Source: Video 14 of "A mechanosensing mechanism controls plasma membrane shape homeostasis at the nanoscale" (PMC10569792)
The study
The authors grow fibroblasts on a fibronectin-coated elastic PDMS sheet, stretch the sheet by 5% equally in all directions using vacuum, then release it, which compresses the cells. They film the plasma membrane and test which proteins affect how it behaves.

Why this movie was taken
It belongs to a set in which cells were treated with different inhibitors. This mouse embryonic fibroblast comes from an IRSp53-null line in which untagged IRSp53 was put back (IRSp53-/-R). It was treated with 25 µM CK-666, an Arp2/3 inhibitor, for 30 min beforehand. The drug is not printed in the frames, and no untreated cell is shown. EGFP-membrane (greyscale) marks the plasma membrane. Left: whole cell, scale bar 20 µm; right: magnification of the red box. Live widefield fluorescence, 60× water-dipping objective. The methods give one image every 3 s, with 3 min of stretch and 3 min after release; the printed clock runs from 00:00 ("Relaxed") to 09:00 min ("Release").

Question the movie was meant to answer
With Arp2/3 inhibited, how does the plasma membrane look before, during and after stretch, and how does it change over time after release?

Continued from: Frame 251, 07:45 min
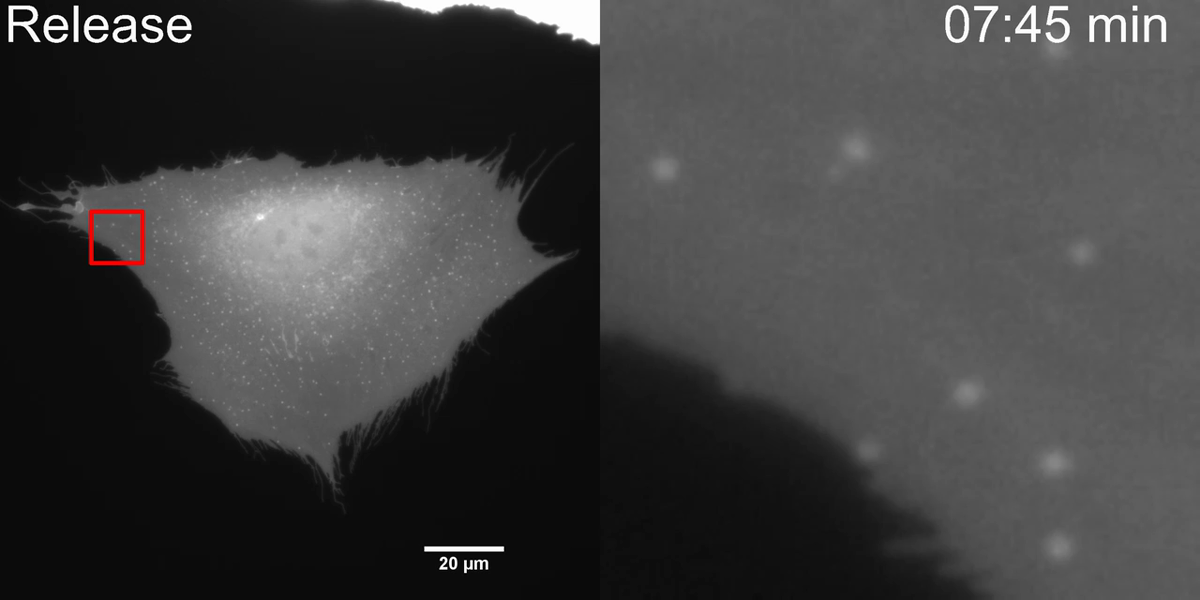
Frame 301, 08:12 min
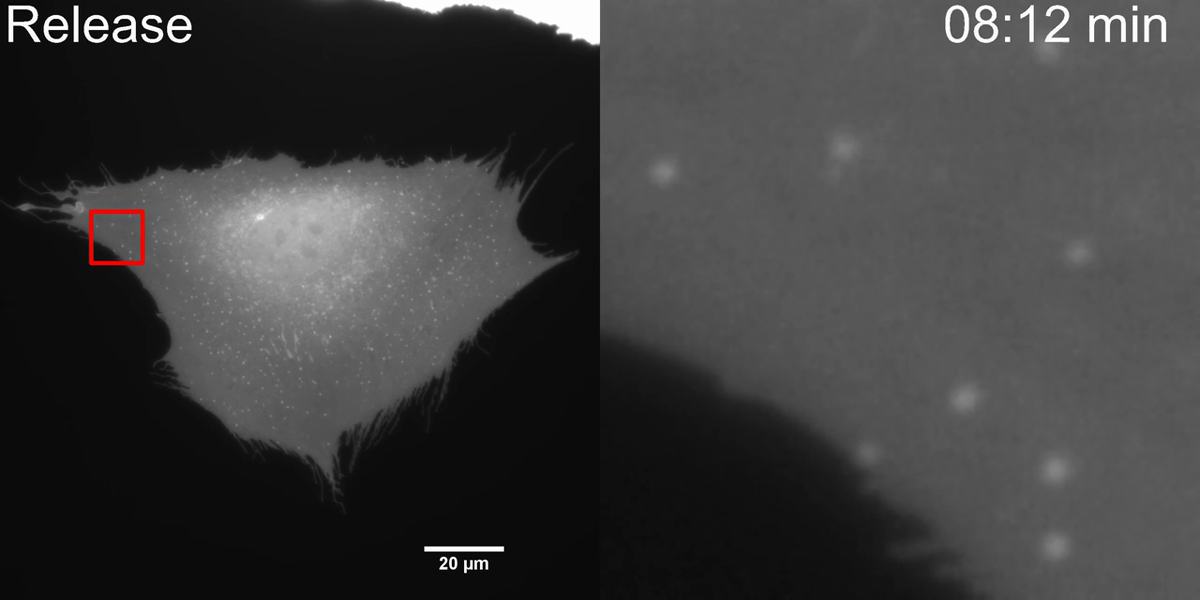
The fibroblast keeps its surplus membrane in folds just over two minutes after release. All seven distinct folds in the magnified periphery survive, and spots still dot the whole cell. In this interval their contrast against the membrane is steady, so the dimming is shared bleaching rather than flattening. In other cells at this stage, comparable reservoirs have largely been resorbed within about two minutes (PMC4490354), so the persistence fits slowed clearing under CK-666, though temperature and stretch size also affect the pace.

Two kinds of movement stand out. The pair nearest the fringe fibres closes by a further 0.2 µm, continuing its slow approach, as local cortical or membrane flow would do. The main spot of the tailed pair has shifted about 0.2 µm relative to its neighbours, mostly within the last part of the interval, while its faint companion stayed nearly fixed. That independent shift favours a bent tubule swinging on a held base, although two neighbouring folds, one sliding slightly, could look the same. The pair has not separated, so there is no sign of fission.

The cell edge is almost unchanged, with its tips anchored and no lamellipodium, so adhesion and edge tension still hold the outline.

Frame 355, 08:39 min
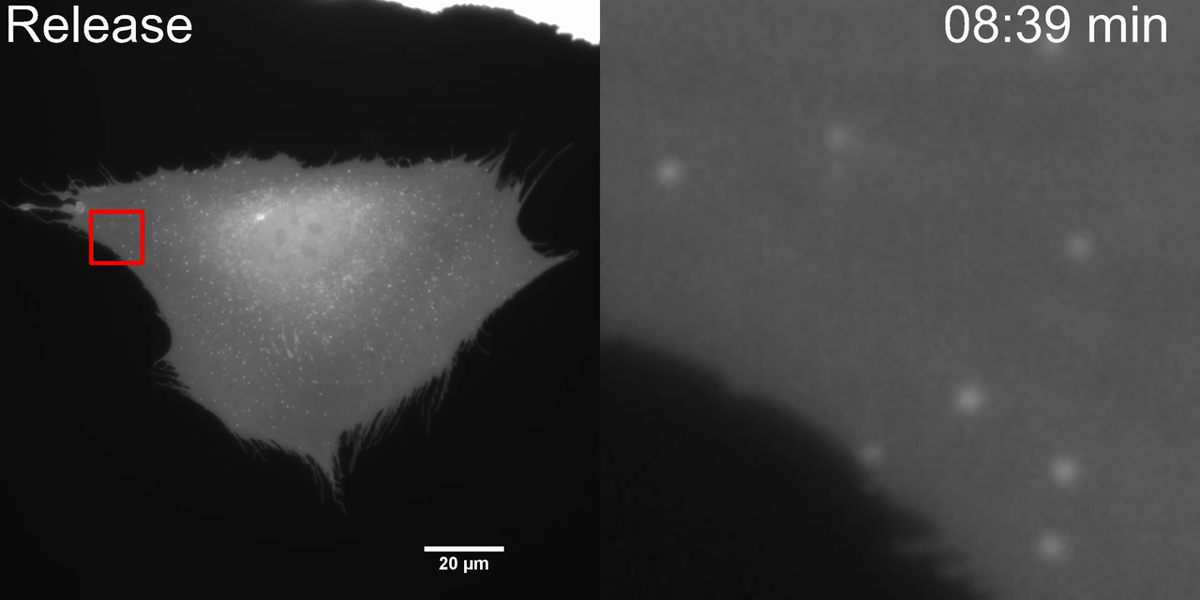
The fibroblast still stores surplus membrane in folds more than two and a half minutes after release, with movement and fading confined to some of them. All seven in the magnified periphery survive. The two nearest the fringe fibres stop approaching and instead shift sideways in opposite directions, changing their relative position by about 0.3 µm, mostly in the last part of the interval. Stage movement cannot explain that, so local cortical flow or tilting of folds on held bases is more likely.

The main spot of the tailed pair has also drifted about 0.3 µm further relative to its neighbours and grown fainter, while the fold beside it keeps its contrast. General bleaching therefore cannot explain all of the fading. This fold is probably flattening or tilting out of focus, but it has not vanished. Across the cell about three quarters of folds still keep at least half their starting contrast, so clearing under CK-666 continues but remains slow and incomplete.

The edge and anchored tips hold with no lamellipodium, so the folds are moving within an otherwise quiet cell.

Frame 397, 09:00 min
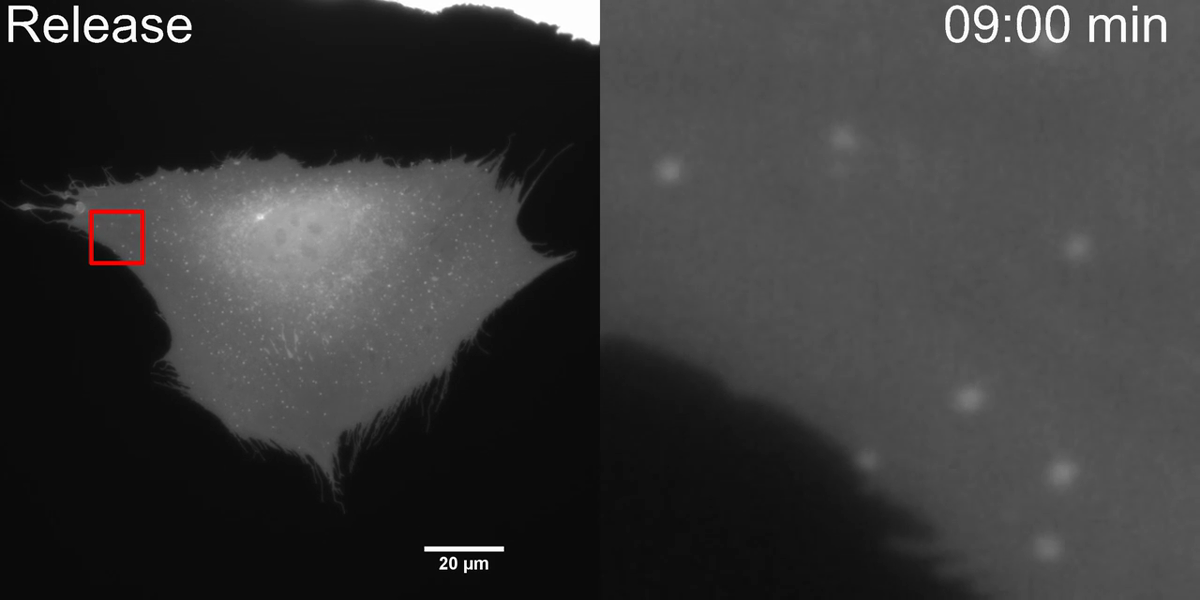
The fibroblast ends the movie, about three minutes after release, with much of its surplus membrane still held in folds. All seven in the magnified periphery survive, where a lone rod and one spot were seen before stretch. Across the cell nearly three quarters of the folds present just after release keep at least half their starting contrast, so its membrane has not returned to its resting shape.

Several folds soften together about 10 s before the end and then partly sharpen again, so small focus changes affect their apparent strength. Over the whole release, though, the tailed fold and the one toward the interior have lost roughly a fifth to a third of their contrast while others nearby lost almost none, with the edge equally sharp; some folds are therefore slowly flattening. Little moves in this last interval.

Compression alone can create these folds with Arp2/3 inhibited, while their persistence fits a need for branched actin to push them flat. Companion cells without CK-666, including ones given formin or myosin inhibitors, lost most of theirs within about 80-110 s, so clearing is delayed here, although each is a single cell and none is a matched vehicle control. The anchored outline holds, without a lamellipodium.

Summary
This fibroblast is held by adhesions at its tips, so the elastic sheet sets its footprint while its membrane must adjust its area. At rest (00:00-02:00) the peripheral membrane was nearly smooth, the edge was quiet, and about a hundred short rods and puncta around the cell centre swayed but kept their sites, as attached dorsal protrusions or ridges would. Under stretch (03:00-05:00) the footprint grew by about 4% and most of those rods and puncta flattened or vanished, along with the lone rod in the magnified periphery, as expected if small reserves unfold under tension.

At release (06:00) the footprint shrank back to its resting size, and hundreds of discrete spots about 0.5 µm wide in focus appeared over the cell. Their sudden appearance fits surplus membrane buckling passively into folds or short tubes. Seven in the magnified periphery all remained at 09:00, some creeping by a few tenths of a micrometre. Across the cell, about 85% of folds kept at least half their contrast at 07:21 and nearly three quarters at 09:00. In other work, such reservoirs form passively but need ATP and actin to be resorbed, usually within about 2 min (PMC4490354). With Arp2/3 inhibited, that actin push is probably weakened, though this marker shows no actin.

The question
With CK-666, the thin peripheral membrane is nearly smooth before stretch (00:00), the whole cell is smoother during it (03:00-05:00), and it is covered in folds after release (06:00). The folds then clear slowly: overall dimming is mostly bleaching, but a minority lose contrast against the membrane while the edge stays sharp, so a quarter or so have faded by more than half at 09:00.

Fold formation does not require full Arp2/3 activity, but clearing is delayed. In companion cells from the same study, only about a fifth of folds kept half their contrast at 07:21 in an untreated human fibroblast and an IRSp53-overexpressing mouse fibroblast, and under two fifths in cells given wiskostatin, SMIFH2 or a myosin inhibitor. This supports a role for branched actin in flattening. It remains one cell per condition without a matched vehicle control, and recording stops before the folds clear.

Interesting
1. The edge recovers while the surface folds persist. The magnified edge is scalloped after release, has lost about half its roughness between 06:27 and 07:45, and is as smooth as under stretch by 08:12, so line tension may remove slack at the edge without much branched actin. Moderately sure, because this is one region. Test: compare edge and fold recovery with and without CK-666, then with myosin inhibited.

2. The folds mostly do not reuse resting structures. Across the cell, about 20% of resting rods and puncta have a fold within 0.75 µm after release, little more than the 14% expected by chance. Weak cortical attachment, rather than earlier shape, may select the sites. Moderately sure, since the alignment is approximate. Test: repeat stretches on the same cell while imaging ezrin and cortical actin.

3. The thick rods below the centre survive stretch, one of them kinked, when most smaller rods vanish. They may have an actin core or be dorsal ridges. Confident that they persist, unsure what they are. Test: label F-actin and image in three dimensions, or use correlative electron microscopy.

